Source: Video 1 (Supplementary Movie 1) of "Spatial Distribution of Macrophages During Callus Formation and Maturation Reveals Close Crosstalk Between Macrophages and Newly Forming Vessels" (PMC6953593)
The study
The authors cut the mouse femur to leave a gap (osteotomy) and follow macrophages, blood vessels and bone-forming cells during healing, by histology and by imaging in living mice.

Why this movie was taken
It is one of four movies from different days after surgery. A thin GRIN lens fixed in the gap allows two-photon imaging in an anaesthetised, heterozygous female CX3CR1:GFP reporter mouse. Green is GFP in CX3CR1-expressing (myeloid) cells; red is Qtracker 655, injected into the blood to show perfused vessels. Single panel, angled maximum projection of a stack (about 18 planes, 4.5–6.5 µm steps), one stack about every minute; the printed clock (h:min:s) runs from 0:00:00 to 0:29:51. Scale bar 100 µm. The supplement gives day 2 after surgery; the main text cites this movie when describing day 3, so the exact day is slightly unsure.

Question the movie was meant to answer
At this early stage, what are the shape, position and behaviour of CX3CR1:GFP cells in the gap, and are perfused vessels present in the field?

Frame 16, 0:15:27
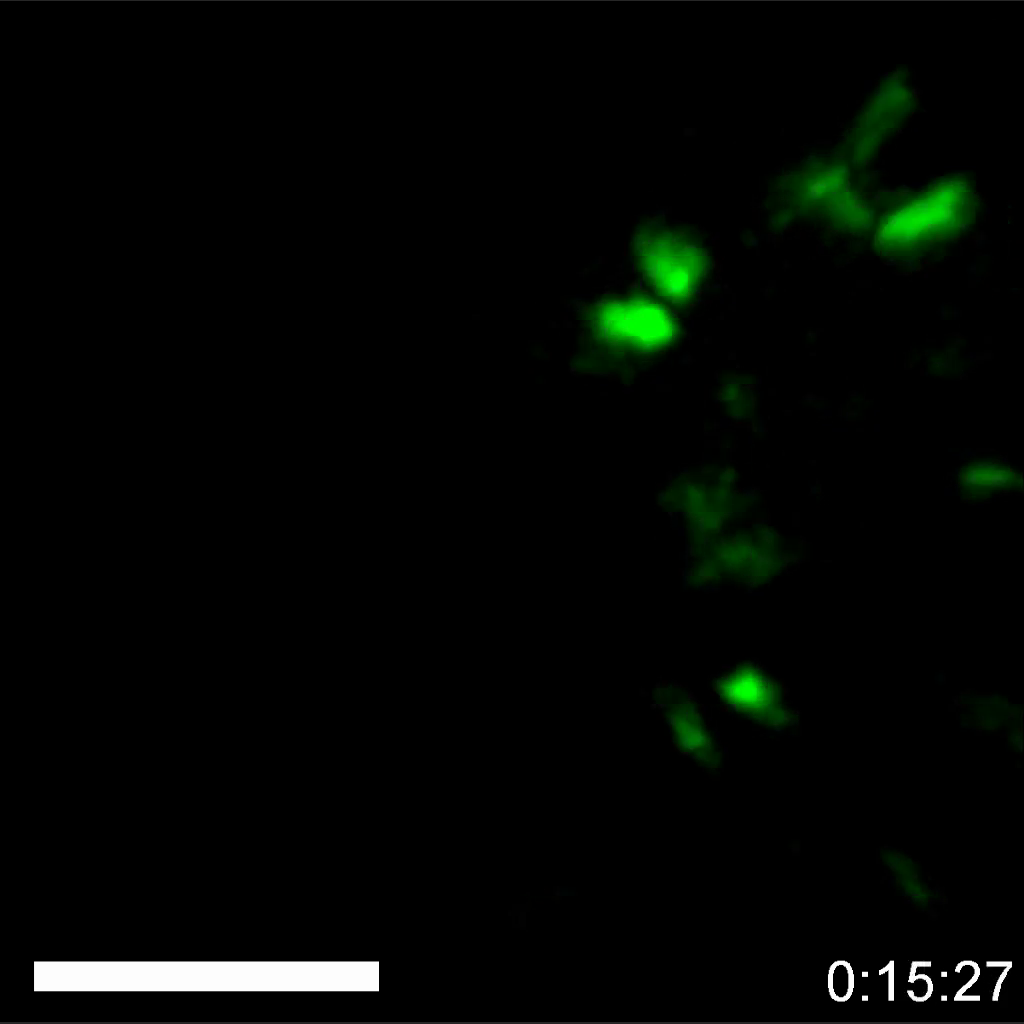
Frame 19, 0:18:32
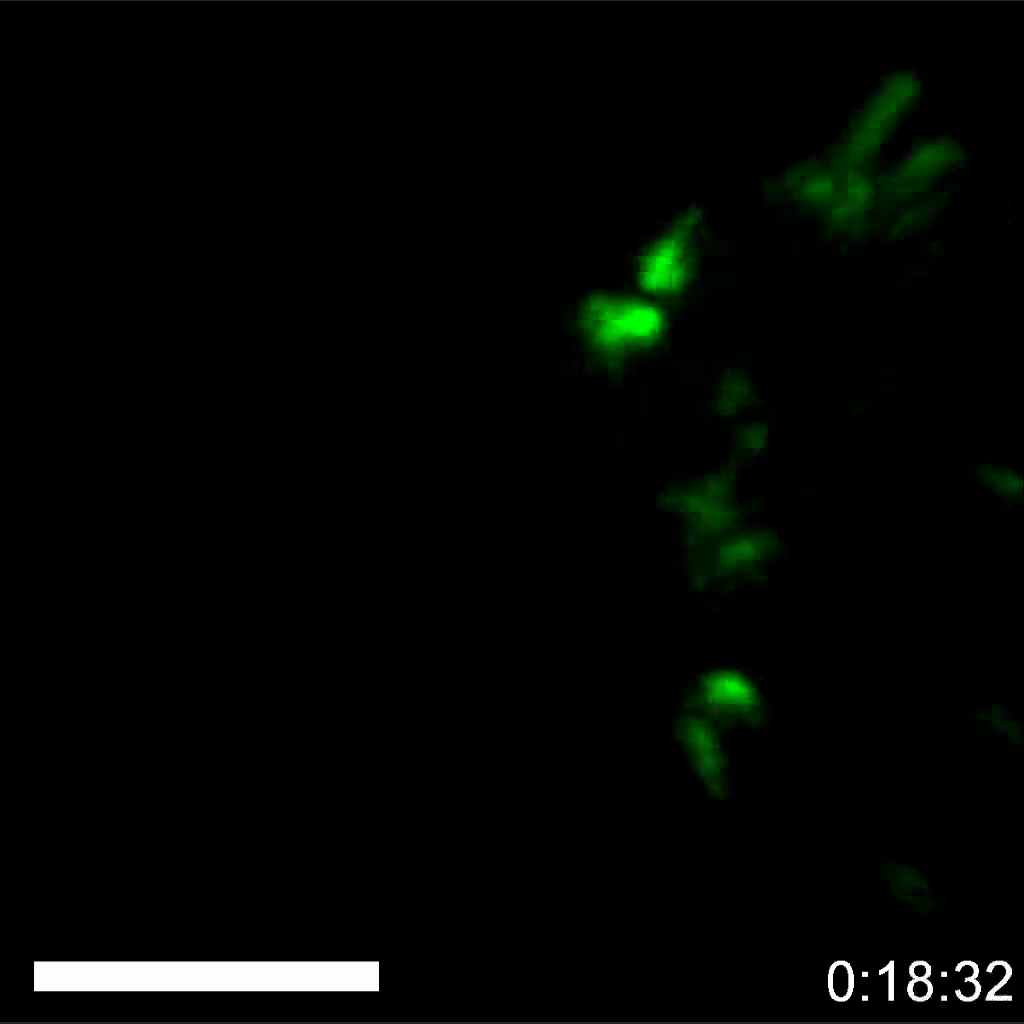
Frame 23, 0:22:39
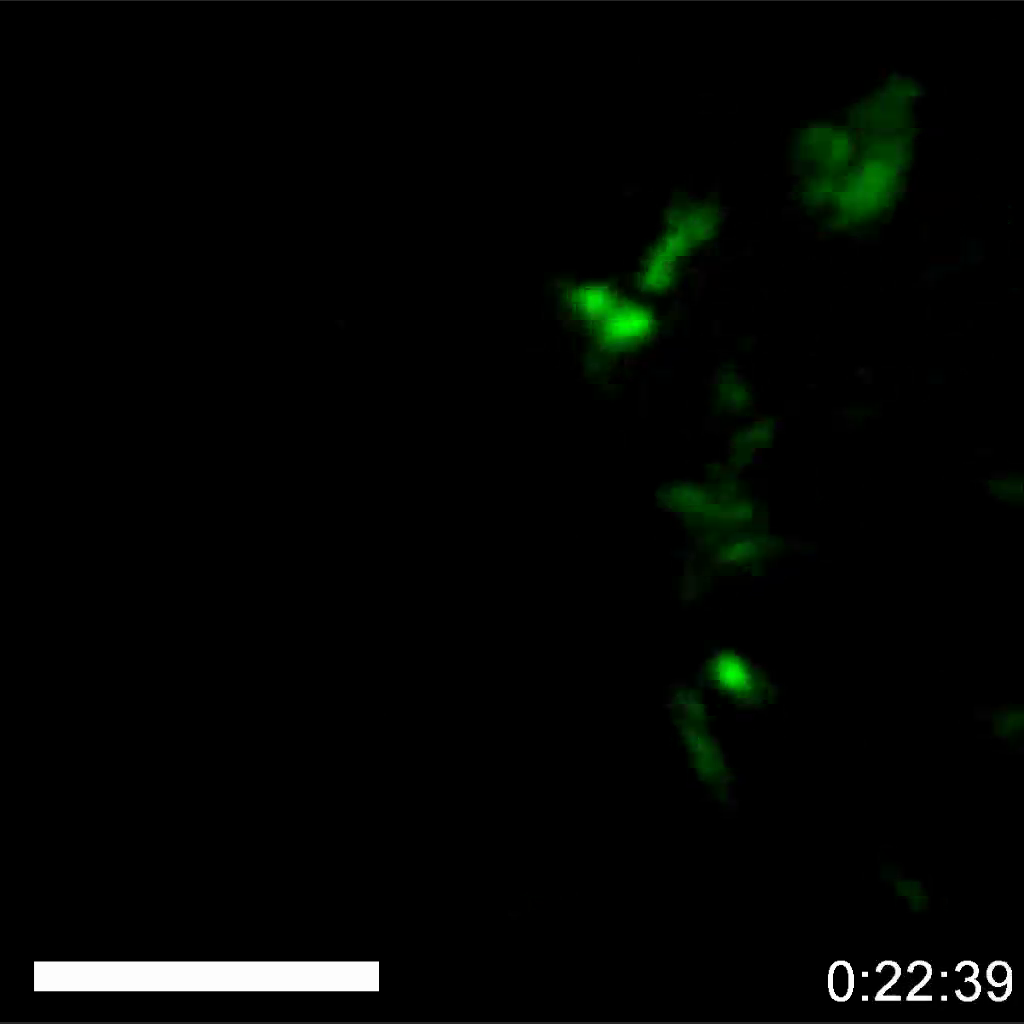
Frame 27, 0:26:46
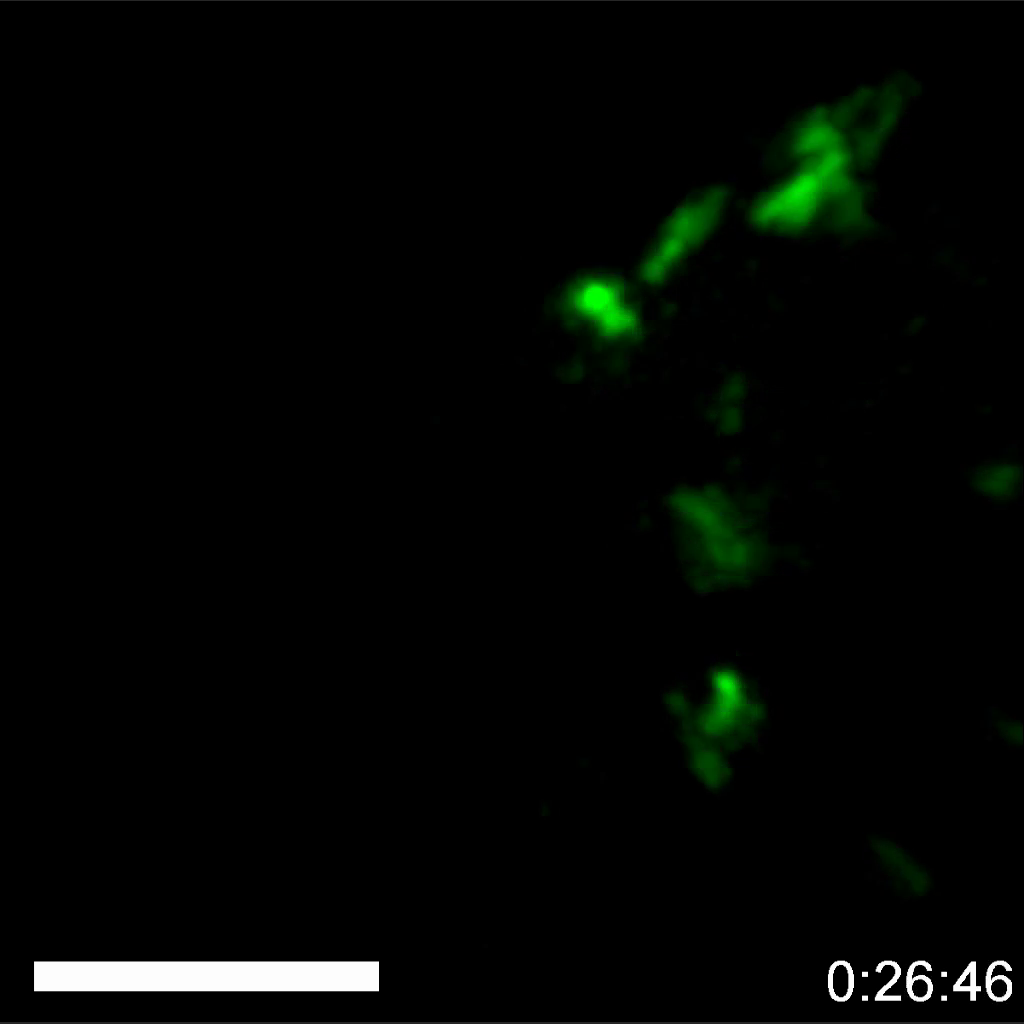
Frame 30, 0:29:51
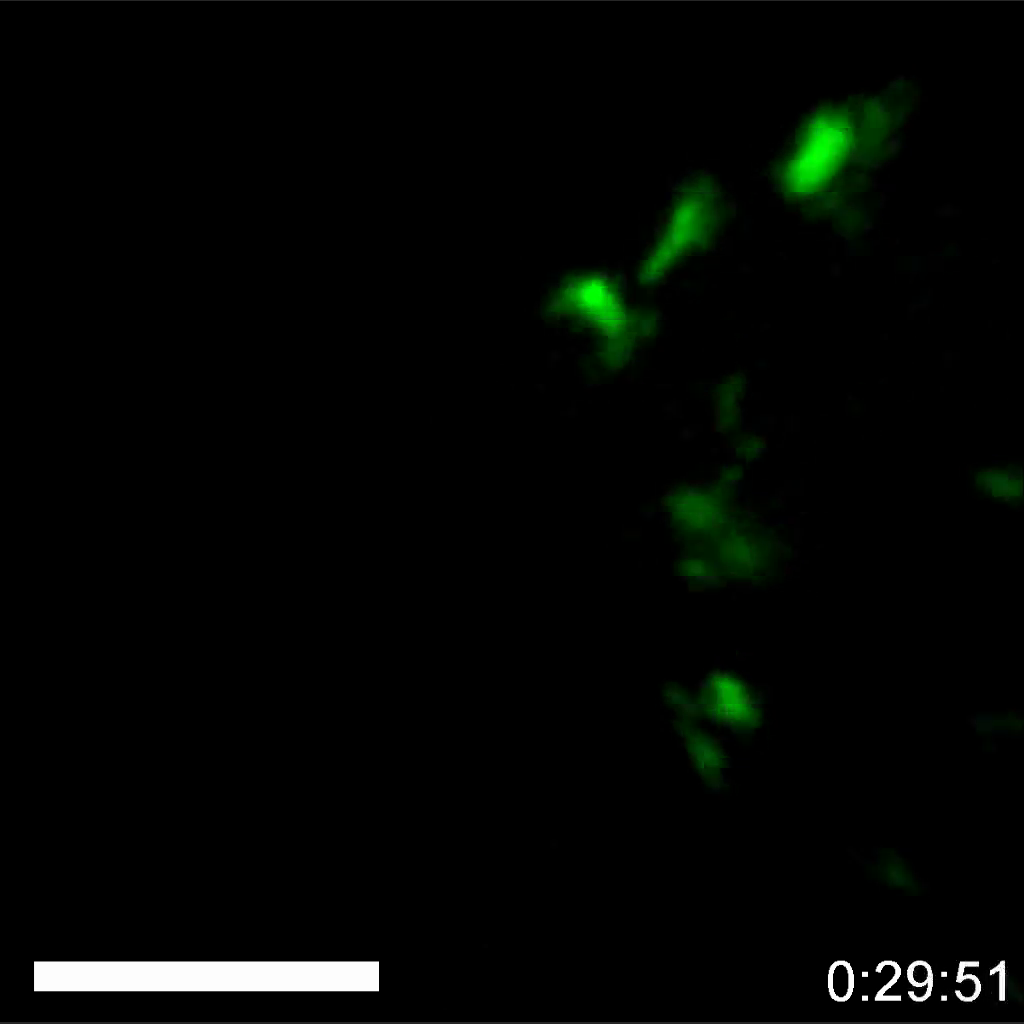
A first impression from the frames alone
The brightest cell transfers its bulk through a two-lobed, narrow-waisted shape. Seen: a small knob appears on the side facing the cell-poor region, brightens over several minutes, and by 0:25:44 the cell shows two similar bright foci about 10 µm apart with a dim waist. By 0:27:48 most signal lies on the knob side and the old centre has faded to a tail. The step lies mainly across the direction of blur, so depth elongation does not easily explain it. Inference: the cell lodges a front lobe and then pours its body through, as leukocytes do when squeezing through a small pore. Slow net movement could then be limited by fibrin pore size and nuclear passage rather than weak motility. Alternatives are two overlapping cells trading brightness, or an unconstrained bilobed cell.

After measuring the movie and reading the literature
Cell's signal shifts into a side lobe
In one immune cell (or possibly two overlapping ones) in a healing bone gap, the green signal shifts over about ten minutes into a side lobe 11 µm away, but no clearly narrow neck, nucleus or pore can be seen, so squeezing through a pore is not shown.

The tests that would settle this cannot be run here: there is no nuclear, membrane or matrix label, and only a maximum projection. What follows rests on one event in one of four movies.

Two to three days after the cut, a few CX3CR1:GFP cells lie beside an empty part of the bone gap. The brightest object changes place in a step. Through frame 19 most of its signal lies in one body. In frame 20 a separate lobe stands out about 11 µm away on the empty side. In frames 21-26, about five minutes, the two foci stay nearly still and share the signal about equally. By frame 29 the new lobe holds 83%, then 72% in frame 30. Whole-frame shifts are under 1 µm per frame, and both foci are clear in frames with almost no clipping.

The narrow waist is not secure. By half-height width the waist is wider than the new lobe in frames 20-24. At one brightness level it is narrower only in frames 22-26, at a higher level throughout frames 20-26. A rough simulation needs a neck of about 4-6 µm. Other lobes appear at the same time.

Is it one cell? Probably, but the evidence is mixed. The whole object's signal does not end higher, yet the two-disc sum rises from 236 to 329, and neighbouring objects that later part show equally shallow dips while close. Two overlapping cells remain possible, about 20%.

Is it a pore? The dip stays in place in frames 20-26 while the centroid advances 4.4 µm, so the first reader's refutation test is not met. Lobe filling without a pore, or two parked cells, would look the same. Pore size, nuclear passage and a limit on speed are untested; about 15%.

It repeats in 0 of 3 other movies at the same threshold. With a lowered threshold, 1 of 20 persistent pairs in Video_2 makes a dim, similar shift. Videos 3 and 4 give 0 of 95 and 0 of 31, but are crowded.

The paper says only that these cells are non-round and move; Figure 5H shows one still, and the supplement calls them motile. Stepwise advance through visible pores is known in tumour cells, nuclear squeezing in fly immune cells and shape switching in fish macrophages. What is left is one unlabelled example in a fracture gap.

Verdict: a real shift of signal, best read as ordinary amoeboid stepping (about 60%). Interest is low.

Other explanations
1. Two overlapping cells trading brightness, about 20%. For: near-stationary foci; rise of the two-disc signal; two neighbouring objects that later part give valley ratios of 0.75-1.00 while close (f3-9), so valley depth cannot tell one cell from two. Against: whole-object signal does not end higher; the old focus fades to a tail at the knob instead of leaving as a body, while the neighbour moves off to 35 µm.
2. Fixed-pore passage with nuclear squeezing, about 15%. For: valley stays within about 1.3 µm in f20-26 while the centroid moves about 4.4 µm, so the first reader's refutation test is not met; neck narrower than the knob in f23-26 at level 100 and in f20-26 at level 150. Against: no narrowing by half-height width in f20-24; simulated neck about 4-6 µm; lobes in other directions at once. Pore, nucleus and speed limit all untested.
3. Depth movement, display clipping or offset, about 5%. For: maximum projection, median filter, clipped peaks in f25-30, two-disc rise. Against: two foci persist with 0-0.2% clipping in f21-24.
4. Division, <1%: ends as one main focus.

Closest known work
Nearest for the stepping idea: PMC6627020 (opened by passages). HT1080 tumour cells in collagen and 10 µm² pores move in saltatory steps with nuclear prolapse, gliding and recoil. Same: front lobe first, stepwise advance. Differs: nucleus and pores are seen there; tumour cell in vitro. What is left as new is only one unlabelled example in a mouse fracture gap.
PMC6953593 (opened): same movie, reports motile non-round cells only.
PMC8115330 (opened by passages): zebrafish macrophages pass in turn through four shapes while migrating in vivo; no lobe-filling measurement in the passages read.
PMC11894099 (opened by passages): Drosophila immune cells squeeze labelled nuclei in wing vessels; also notes deformed nuclei in the relatively unconfined early wing, so deformation alone does not prove confinement.
PMC12307229 (opened by passages): leukocytes use a central actin pool to open a path in confinement.
PMC6250837 (opened by passages): review of neutrophil nuclear deformation.
PMC5735140 (opened by passages): this lens method, about 1.0 µm lateral and 7.4 µm axial resolution in marrow.
Not opened, abstract only: PMC11338266, PMC10635396.

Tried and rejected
Drift: rejected. Clipping as the cause of two foci: rejected for f21-24. Clearly narrow waist: not supported; depends on the level chosen. Valley depth as proof of one cell: rejected by the neighbouring pair. Signal conservation as proof of one cell: rejected, because whole-object and two-disc totals disagree. Fixed valley as proof of a pore: rejected, since parked overlapping cells or simple lobe filling also give it. My first draft called the pair detector blind; it was not, its limits were set after seeing the event.

